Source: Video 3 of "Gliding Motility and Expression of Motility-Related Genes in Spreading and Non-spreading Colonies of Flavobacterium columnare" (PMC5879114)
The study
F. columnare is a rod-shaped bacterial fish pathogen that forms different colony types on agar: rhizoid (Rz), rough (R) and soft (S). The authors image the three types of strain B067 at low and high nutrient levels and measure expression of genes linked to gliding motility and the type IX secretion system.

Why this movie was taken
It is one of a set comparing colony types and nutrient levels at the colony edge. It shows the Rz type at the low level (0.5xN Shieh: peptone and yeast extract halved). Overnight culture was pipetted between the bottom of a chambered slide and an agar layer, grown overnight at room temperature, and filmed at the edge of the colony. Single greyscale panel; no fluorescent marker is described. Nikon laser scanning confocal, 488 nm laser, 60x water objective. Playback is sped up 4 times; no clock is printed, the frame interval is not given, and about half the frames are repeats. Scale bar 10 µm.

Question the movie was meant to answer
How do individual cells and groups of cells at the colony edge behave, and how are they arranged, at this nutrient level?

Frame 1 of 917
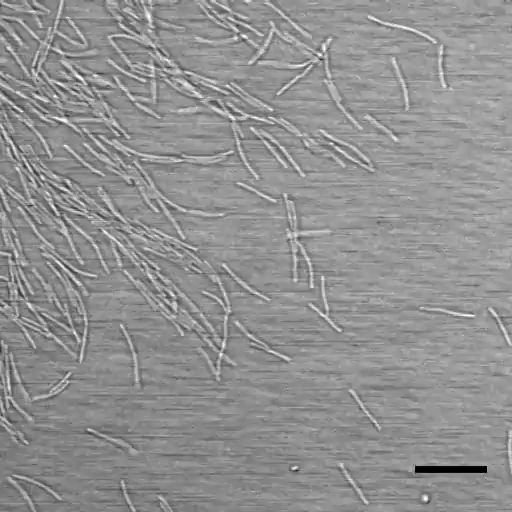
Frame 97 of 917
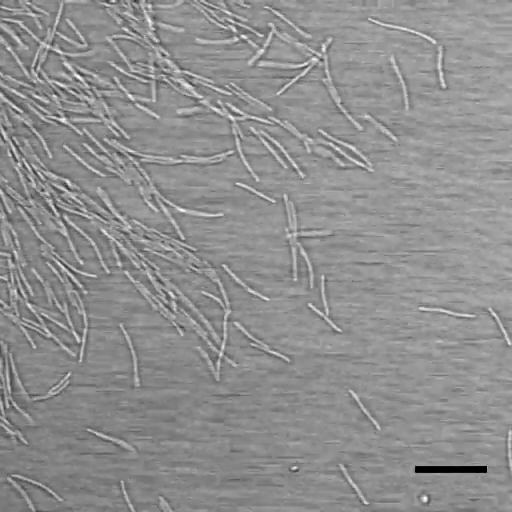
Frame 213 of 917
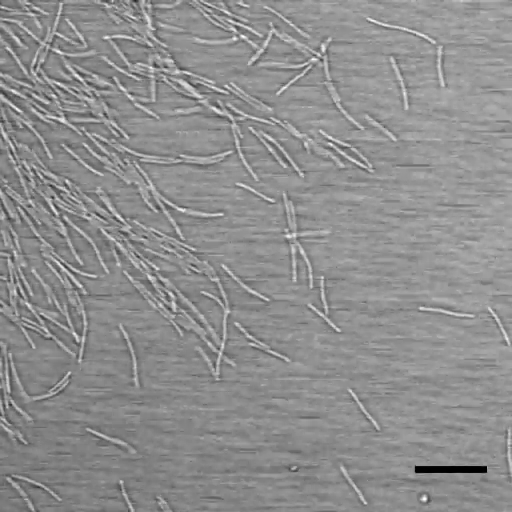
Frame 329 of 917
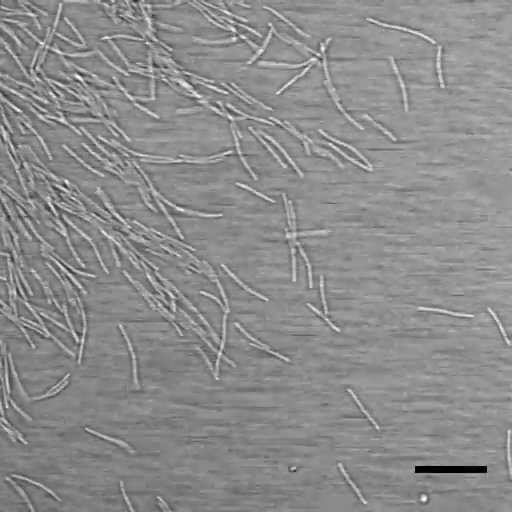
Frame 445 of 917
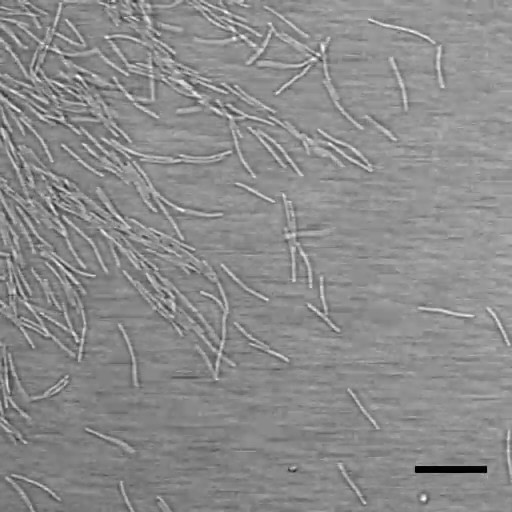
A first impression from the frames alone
Movement occurs almost only among touching cells, while lone rods with free space stay fixed. Several packed rods slide by one to many micrometres, but most isolated rods stay within about 0.1 µm after shared drift is removed. Crowding would predict the opposite. Inference: neighbours may provide a better gliding surface, lift cells off a sticky substrate, carry shared slime or moisture, or trigger motor activity by contact. The lower stream is packed yet nearly still, so contact alone is not enough.

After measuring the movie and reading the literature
Packed bacteria slide, lone ones barely move
At one colony edge of a gliding fish bacterium, crowded cells slid by up to micrometres while 9 of 11 lone cells ahead stayed put and 2 crept slightly, but touching cells in the same sparse area were mostly still too and two lone cells in another movie moved by micrometres, so touching cannot be named as the cause.

Flavobacterium columnare glides with surface adhesins, and the paper presents this movie as cells gliding along their neighbours at the edge of a rhizoid colony. The first reader went further: movement needs touching cells, so contact may enable gliding.

The evidence against that cause comes first. Once touching and lone cells are compared in equally sparse surroundings, 6 of 29 contact tips and 3 of 25 lone tips changed (p=0.48). Small touching groups ahead of the edge, such as the cross of about five cells, are mostly as still as singles. In the 8-hour rhizoid movie, 2 of 2 measured lone rods moved with no visible neighbour: one by 3, 3 and 6 µm in successive frames before resting about 15 frames, the other by about 2 µm and back. That movie uses normal nutrients and roughly one frame a minute; brief contacts or overlapping cells cannot be excluded, and the rods were picked by eye.

The raw pattern is nevertheless mostly real. With 0.3 µm of drift removed, motion is concentrated in the upper stream and the dense left side. Of 11 isolated rods, 9 stay within 0.05 µm, 2 creep about 0.14 µm and none exceeds about 0.2 µm. The same tracker recovers a cell sliding 1.1 µm along one partner ahead of the edge and a stream cell advancing 1.6 µm. Pooled over the field, 89 of 157 contact tips changed against 5 of 31 lone tips, but lone tips sit mainly in the sparse zone.

Results that go the other way: the micrometre movers ahead of the edge in this movie lie along another cell, and in the densest zone contact tips moved more often (73 of 100 against 2 of 6, p=0.06). The sparse comparison is small, so some help from neighbours is not excluded.

Other movies do not show the contrast. At high nutrients, and in the rough type, crowded and lone cells are both nearly still; the soft type has no lone rods in view. Separate rhizoid cells move on bare plastic, as the paper says.

Seen: patchy movement, with cells that run and rest. Untested: the cause, whether adhesion, wetting, slime, cell state or contact. The paper already reports gliding along neighbours and mixed motile and non-motile cells (Figure 3). Isolated cells that do not move are classic for Myxococcus pilus motility, a different motor. What remains new is a small description from one field. Scoring every cell before and after first touch would settle it.

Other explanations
1. Neighbours physically help, as better gliding surface, shared slime or lift off a sticky substrate (about 25%). For: movers slide along partners; paper describes gliding along adjacent cells. Against: sparse-zone contact tips 6 of 29 moved, not distinguishable from lone 3 of 25; 2 of 2 lone rods in Video 9 moved. The second Video 9 rod leaves when a neighbour arrives at frames 58-60, but it had already moved 2 µm alone, so this event is no evidence for release by touch.
2. Contact switches the motor on (about 3%). Against: same cases; motor state was not measured.
3. Short clip as whole cause (about 5%). If lone cells moved at the sparse contact rate (6 of 29), 0 of 11 would occur with chance 0.08; at a rate of 0.1, 0.31. So the stillness alone is weak evidence.
4. Drift, repeated frames or tracking artefact (about 2%). Against: drift removed, decoded frames all differ, positive controls recovered.

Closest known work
Nearest: PMC5879114 (source, opened): gliding along adjacent cells and mixed motile/non-motile cells in this movie. Left as new: only the description that 9 of 11 lone rods ahead stay put, 2 creep. 
PMC4928896 (opened; Myxococcus): S-motile cells move only within a cell length of a neighbour; same kind of pattern, different pilus motor. 
PMC4094633 (opened; same strain, SEM): organised Rz cells attached to surface and each other by fibres; no live tracking. 
PMC7918930 and PMC8269157 (opened; F. johnsoniae): clusters lead, followers use their tracks; single leading cells lay paths, which differs from fixed lone cells. 
PMC8481357 (opened; F. johnsoniae): single cells glide early, collective microcolonies later. 
PMC4488436 (opened; Myxococcus): contact-dependent protein transfer rescues gliding in mutants; different mechanism.

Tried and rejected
Rigid registration of connected groups hid sliding within a group (group 46 scored 0.06 µm although one cell slid 1.1 µm), so tips were tracked. Automatic blob tracking failed in Video 9; line profiles and pictures were used. Corrected on recheck: I first took the second Video 9 rod as still until touched; a check shows it moved about 2 µm alone before. A third Video 9 rod advanced its lower tip about 7 µm (frames 14-25) but looks double, so it is not counted. The Video 9 rods were picked by eye, not sampled. Videos 2, 6 and 8 were not opened.

